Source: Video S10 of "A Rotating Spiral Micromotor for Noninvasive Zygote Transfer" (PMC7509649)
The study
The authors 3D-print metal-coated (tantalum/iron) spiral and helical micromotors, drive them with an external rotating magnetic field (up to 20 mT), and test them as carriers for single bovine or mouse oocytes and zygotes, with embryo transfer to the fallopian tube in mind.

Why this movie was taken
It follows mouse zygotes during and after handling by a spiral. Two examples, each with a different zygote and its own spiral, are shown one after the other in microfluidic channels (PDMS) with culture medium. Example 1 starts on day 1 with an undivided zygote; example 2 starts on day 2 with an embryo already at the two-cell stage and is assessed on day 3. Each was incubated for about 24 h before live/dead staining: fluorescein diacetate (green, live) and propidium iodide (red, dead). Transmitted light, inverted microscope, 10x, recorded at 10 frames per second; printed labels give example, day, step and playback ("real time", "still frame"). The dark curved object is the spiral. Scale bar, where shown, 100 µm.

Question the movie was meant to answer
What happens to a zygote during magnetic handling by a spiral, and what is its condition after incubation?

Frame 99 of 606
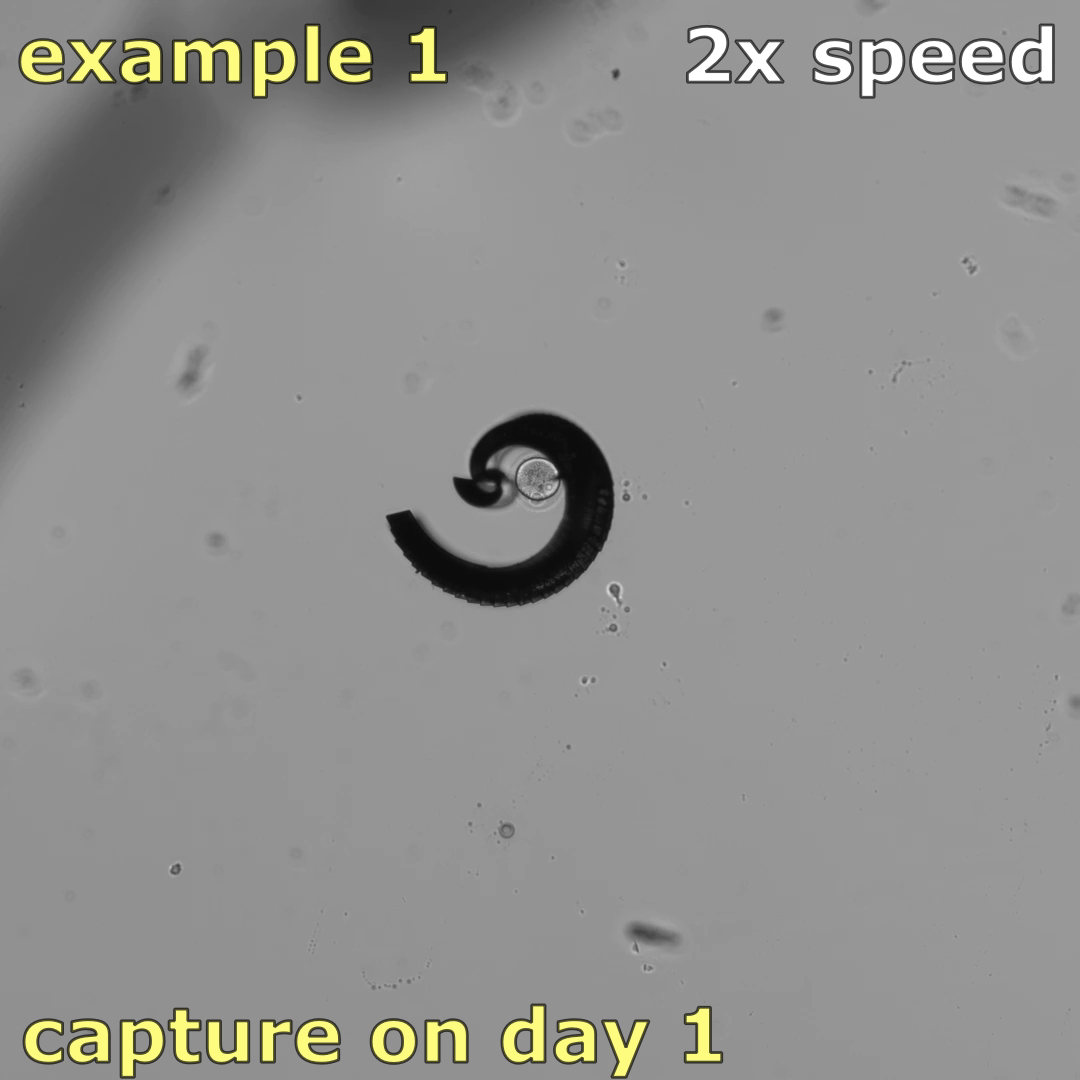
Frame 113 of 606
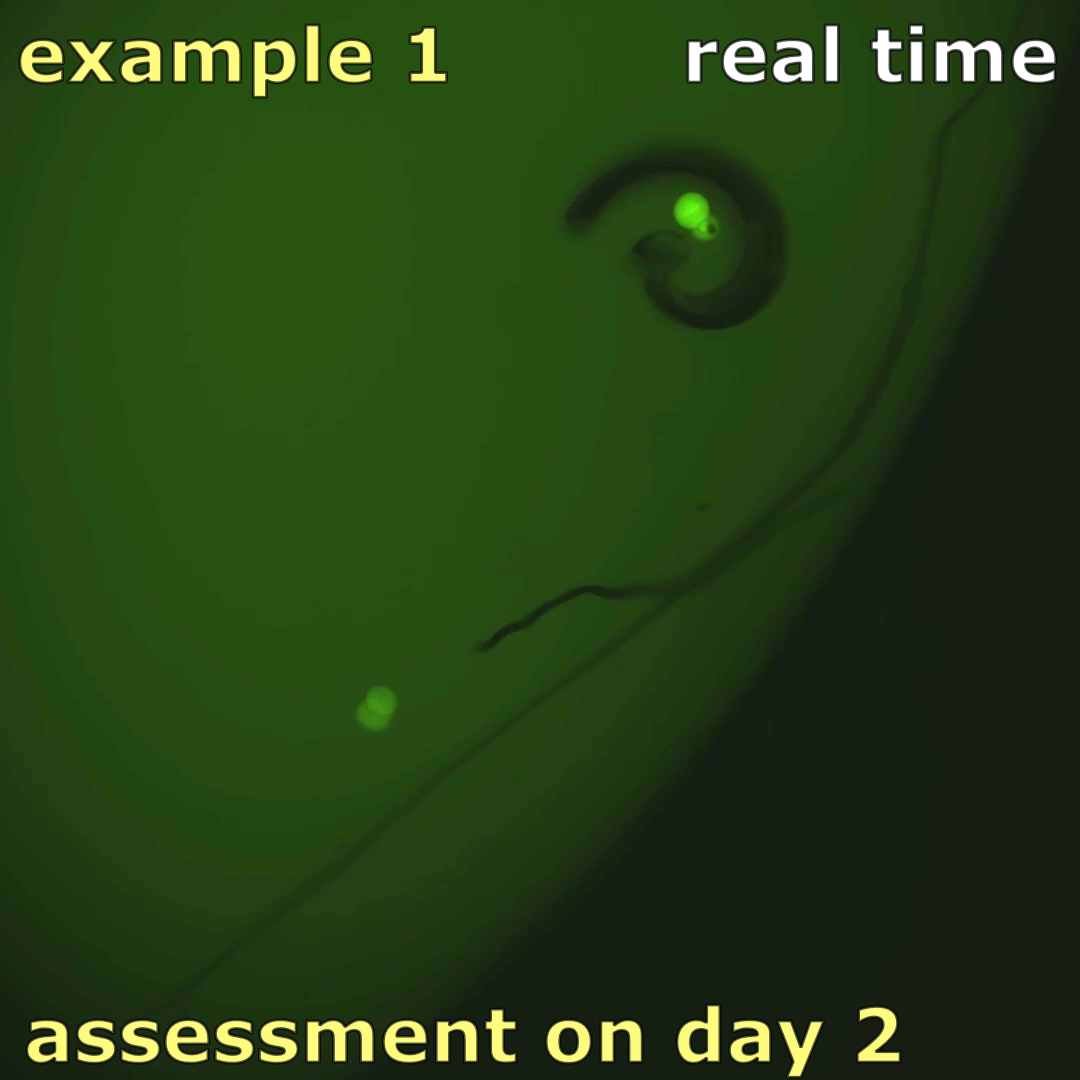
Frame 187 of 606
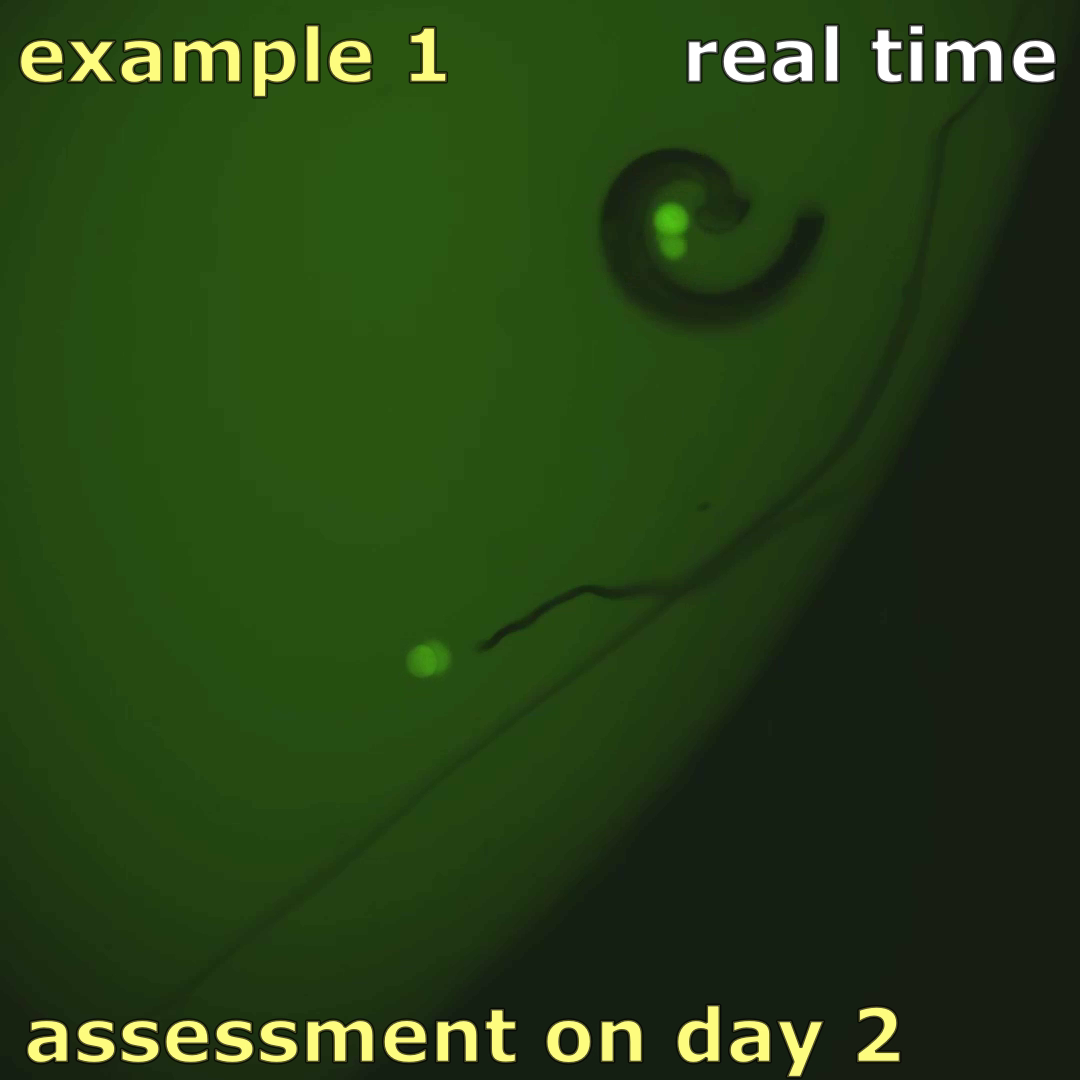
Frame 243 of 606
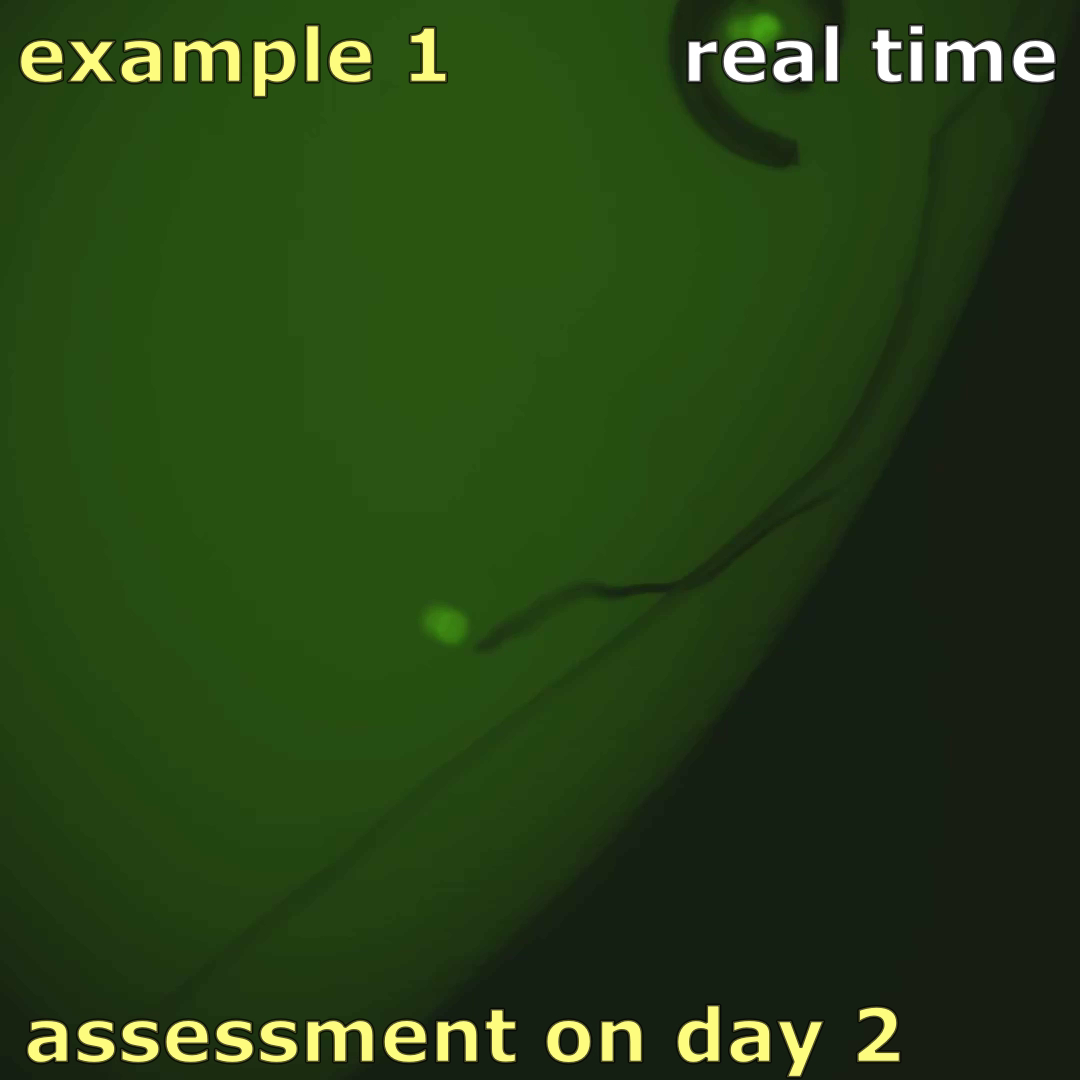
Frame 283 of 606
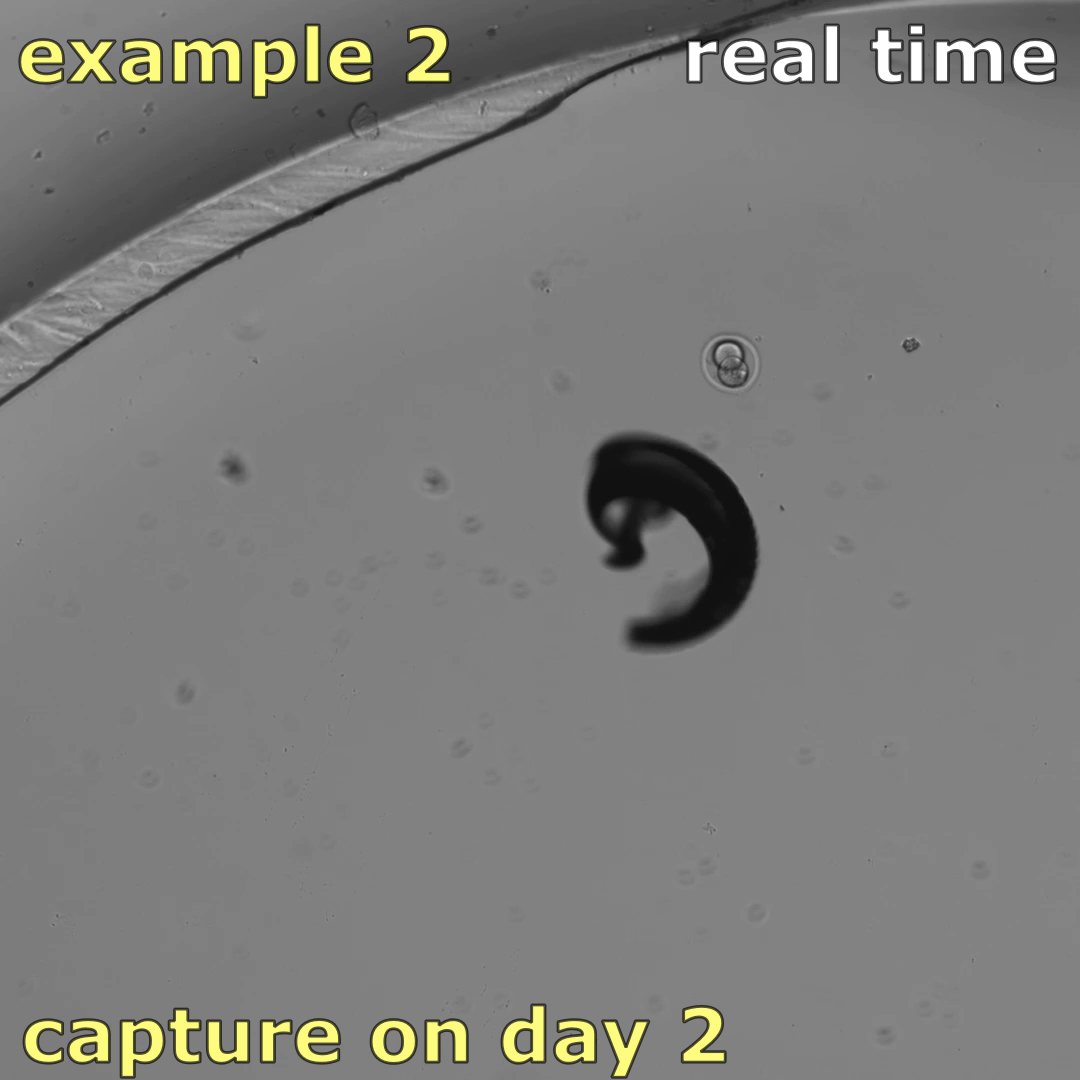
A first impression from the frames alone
The captive and free embryos seem to have exchanged places between the two day-2 clips. Seen: the stained captive has one large and one smaller lobe, and the free embryo has two similar lobes. In transmitted light the captive is even and the free one is uneven with a small body in its cleft. Inference: an exchange explains both mismatches at once. It matters because the uneven cleavage may then belong to an embryo that was never handled.

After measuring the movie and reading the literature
Two embryos seem to swap places between clips
In one experiment (1 of 1 with this pair of clips), the unevenly divided embryo with a small body in its cleft is inside the magnetic coil in the stained clip and in the printed figure, but a look-alike lies outside the coil in the transmitted-light clip, so the coil probably holds a different embryo there; the swap itself was not filmed.

What cannot be shown comes first: nothing films the two embryos changing places. The day-2 clips are joined by a hard cut, the embryos carry no marks, and the last captive is never turned. There is one such experiment.

Example 1 is offered as a zygote caught by a magnetic coil, divided inside it overnight and alive the next day. Each day-2 clip has one embryo in the coil and one free. In the stained clip the captive has a large bright lobe, a smaller dim lobe and a small body in the cleft. Allowing each lobe its own blur, the small lobe is 22-27 pixels and the large one 31-33 in 11 of 11 frames, median ratio 0.77. The free embryo is nearly even, 0.87-0.92 in 6 of 6 frames. In transmitted light the free embryo is the uneven one, ratio 0.65 in four of six frames (the other two fits were poor), with a cleft body. The captive looks roughly even; its lower lobe is 41 pixels in focus, but its upper lobe could not be measured. An even Example 2 embryo gives 0.81-0.94, overlapping the stained captive's upper values, so the cleft body and lobe widths matter more than the ratio.

The paper's Figure 6F-ii shows the captive with a large lobe, a small lobe and a cleft body. That matches the stained captive and resembles the later free embryo. An exchange explains both mismatches; a third embryo is the main rival, and turning or unequal swelling are less likely.

The embryos also look swollen in the transmitted clip. The coil's width is constant, yet two daughter lobes, 43.5 and 41 pixels, exceed the whole day-1 zygote at 39-39.5; by the dark-ring measure the second excess is only about 1 pixel. I infer that this clip came last. The coil's day-1-like pose argues the other way, and its transparency is no guide because coating is uneven by design. Cause and viability are untested.

If that order holds, the uneven embryo was the earlier captive, and the reader's suggestion that it was never handled loses support, though the night is unrecorded. The text read says the zygote divided while remaining in the coil and uses a coating fleck as proof. The fleck marks the coil, not the embryo. No exchange appears in 2 of 2 other movies opened, by sampled frames. This is a caution about sample identity in one example, not new biology.

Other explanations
1) Third embryo, or a different field, in the transmitted clip (about 20%): FOR, the background differs and other cells may be in the channel. AGAINST, the free embryo there has the same large/small/cleft-body pattern as the stained captive and Figure 6F-ii. Untested: number of embryos in the channel.
2) Same captive seen from another side (about 12%): FOR, the stained captive's ratio reaches 0.84-0.86 in some frames, within the even control's range. AGAINST, a sphere keeps its width when turned, and in 11 of 11 fitted frames the small lobe is 22-27 px against 41 px later.
3) Unequal swelling without exchange (about 8%): needs one lobe to grow about 3-5 fold in volume and one free lobe to shrink. Swelling is apparently present, so this cannot be ruled out.
4) Transmitted clip taken first (about 25%, compatible with an exchange): FOR, the coil pose is almost that of day 1. AGAINST, swollen cells would have had to recover before staining.
5) Magnification change: not supported, spiral width constant to about 4%.

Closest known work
PMC7509649 (opened; the nearest): same experiment; reports division in the coil, release by counter-rotation, loss and recapture by helices, and oversized spirals losing cells during pipetting. Left as new: the mismatch of captives between its own clips. PMC8836137 (opened at searched passages): review of human embryo fragments and persisting polar bodies in the perivitelline space; makes the small cleft body ordinary; says nothing on sample identity. PMC11741683 and PMC5557898 (not opened, search openings only): differences between sister two-cell blastomeres in mouse. Five searches returned no micromotor paper reporting an embryo exchange.

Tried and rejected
Brightness-peak tracking locked onto printed labels; replaced by masked tracking. Single-circle fits failed on overlapping stained lobes (215-227), gave 0.88 for the captive at frame 187, and gave 0.80 and 0.83 for the transmitted free embryo at 261 and 275. Upper captive lobe fits unstable. Dark-ring diameters for the free lobes ran to the search limit and are not used, but those for the zygote (42.5-43 px) and captive lower lobe (43.5-44 px) are nearly equal, so by that measure the lower lobe exceeds the zygote by only about 1 px. Greater coil transparency (median 0.27 against 0.11 of background) was first taken as a clue to order; dropped, because the supplement says the coating is uneven by design and uncoated parts are transparent, and black level may differ. The dark spot on the stained small lobe was not used. Free-embryo brightness varied within about 17% with focus, no viability information. Propidium iodide not judged.

